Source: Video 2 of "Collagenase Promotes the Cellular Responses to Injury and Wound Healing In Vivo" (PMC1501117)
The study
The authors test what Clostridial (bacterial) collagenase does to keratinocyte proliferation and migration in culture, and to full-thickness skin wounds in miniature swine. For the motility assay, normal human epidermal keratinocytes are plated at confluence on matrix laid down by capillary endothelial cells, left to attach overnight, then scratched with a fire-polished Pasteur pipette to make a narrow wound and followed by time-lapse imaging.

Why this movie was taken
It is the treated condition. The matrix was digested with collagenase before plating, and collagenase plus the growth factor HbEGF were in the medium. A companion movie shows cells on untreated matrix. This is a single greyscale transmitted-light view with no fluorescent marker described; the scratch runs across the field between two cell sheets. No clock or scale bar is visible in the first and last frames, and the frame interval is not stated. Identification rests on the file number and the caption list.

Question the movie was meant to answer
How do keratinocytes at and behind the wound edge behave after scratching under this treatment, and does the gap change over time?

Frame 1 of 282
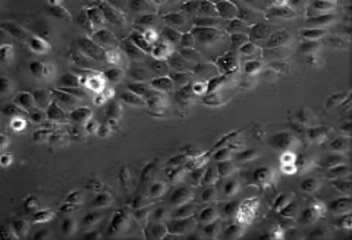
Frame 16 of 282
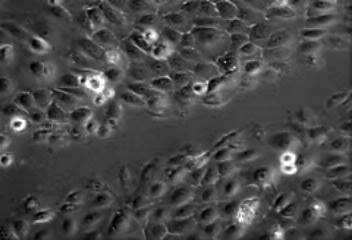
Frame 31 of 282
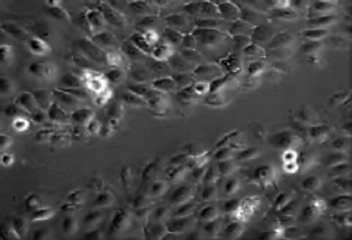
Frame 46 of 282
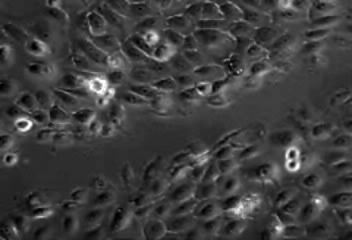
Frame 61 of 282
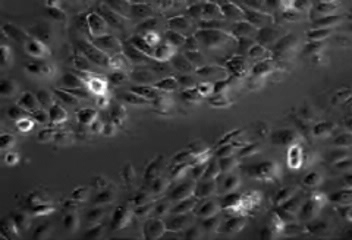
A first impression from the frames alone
The tissue shortens toward the gap and lengthens along it, a convergent-extension-like strain. Seen: landmarks behind both edges approach the margin and also spread apart along the wound axis. In the upper sheet, the brightest rounded cell drifts one way and the bright cluster the other, so their spacing along the wound grows by roughly half by frame 282, most of it after frame 166. The cluster also loses a large part of its distance to the margin. In the lower sheet, the touching pair and the granular body separate along the wound while coming closer across it. Known: tissues can change shape this way by cell elongation, neighbour exchange or both. Inference: front cells may turn parallel to the wound because the whole sheet is stretched along it, and not because each cell steers that way. The notes treat alignment and crowding as separate facts; one strain field could explain both.

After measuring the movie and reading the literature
Patches of wounded skin-cell sheet widen while crowding
In one movie of treated skin-cell sheets closing a scratch, attached tissue in 3 of 6 measured regions became shorter across the wound and 10 to 18 percent longer along it; a weaker case of the same change (1 of 6 regions) was found in the one untreated movie, whose scratch did not close.

When a sheet closes a scratch, one expects the front to lead and the rear to be drawn out behind it. The question was whether this tissue instead shortens toward the gap and lengthens along it. The first reader saw this in a few bright bodies, which might merely slide over the cells.

What did not hold comes first. Neighbour exchanges could not be counted at this resolution, cause was not tested, and the strain is not sheet-wide. Lengthening along with shortening occurs in 3 of 6 treated regions and also, weakly, in 1 of 6 untreated regions.

What is seen: with bright bodies removed, attached tissue in the treated upper middle lengthened 17% along the wound and shortened 22% across it; lower-left 10% and 18%; lower-right 18% and 8%. The other three regions did not lengthen. The movie holds 19 distinct images, and I left out the last because it follows a longer pause. Synthetic deformations were recovered accurately, and lengthening persists away from the margin, although lower-sheet compression weakens there. A sparse independent tracker supports upper lengthening (10 tracks) and lower shortening, but not lower lengthening. Bright bodies separated by 25-35%, not half.

The shortening has a visible source: rear ranks travel farther than the margin, 27 against 6 px in the upper middle. Most regions lose area, so this is crowding with patchy sideways escape, not area-preserving convergent extension.

Does stretch explain cells lying parallel to the wound? Alignment rose clearly in only 2 of 7 treated regions, both near the front, by about what passive deformation predicts or somewhat less. Treated lower-left stretched without aligning, control lower-left was compressed without aligning, and control near-front cells changed alignment almost without strain. One strain field therefore does not explain everything, and where it fits, active cell elongation would give the same numbers.

The untreated gap did not close (10,456 to 11,555 px), yet its lower sheet shortened 15%, with lengthening of 6% in its middle. The effect is more widespread in the treated, closing field, but with one field each neither treatment nor closure can be credited.

The paper says rear cells spread into new space and reports covered area, not strain; Figure 1D shows flattened, margin-parallel cells. The nearest work opened, epicardial gap closure, describes followers pushing and extension-contraction of the opposite sign. What remains is a modest, local new case of a known kind, needing replicate movies.

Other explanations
1. Only loose bright bodies drift (stated refutation): rejected, strain remains with them masked; 5%.
2. Flow bias beside the smooth gap: does not explain along-strain (30 px exclusion, synthetic recovery) but may exaggerate near-margin compression, most of all lower-left; 15% for compression.
3. Active elongation or steering of individual cells along the margin, tissue strain being its sum: not excluded; 45% as driver where cells align. Supported by control alignment without strain.
4. Patchy flow toward uneven free space or ordinary heterogeneity of a motile sheet: upper-left drifts left about 5 px, upper-right right about 17 px; extension in 3 of 6 treated and 1 of 6 control regions fits; 55% as contributor.
5. Stage drift or time jump: translation adds no strain, last image omitted; rejected.
6. Neighbour exchange (true convergent extension): not counted; the large pale cell and several neighbours stay recognisable in the upper-mid; the failure to align in lower-left would fit exchange, rounding or piling up. Cannot tell.

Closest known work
Nearest: PMC13404738 (opened), epicardial gap closure with tissue 'extension-contraction' likened to convergent extension, strain rates from particle image velocimetry, followers pushing the front. Same: tissue strain behind a front, pushing. Differs: extension is radial, contraction circumferential (opposite sign), millimetre gap, day scale. Left as new: only the sign and the keratinocyte scratch setting, in one movie.
PMC3994776 (opened): fly embryo wounds; rows behind stretch toward the wound and intercalate, new junctions parallel to the wound. Differs: laser hole with actin cable, no crowding by rear ranks, no strain tensor.
PMC13290391 (opened): HB-EGF raises traction at the edge and in the bulk of HaCaT monolayers; could explain pushing from behind. Passages read report no along-edge extension.
PMC5990758 (opened): one-dimensional velocity gradients; sideways component not considered.
PMC6131553, PMC3167843: seen in search only.

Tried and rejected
First version of this report said the untreated movie showed no lengthening; a region-by-region rerun found it in lower-mid, so that claim was withdrawn. Bright bodies as markers: overstate the change, and one sheds a cell. Last image: unequal step. First flow run timed out, repeated. Patch tracking kept 36 tracks, too few for regional claims. Neighbour exchange not countable reliably at 352 x 240. Treatment versus closure cannot be tested with one field each. Frame interval and pixel size of the movie unknown, so no rates or microns. Literature: 10 searches.

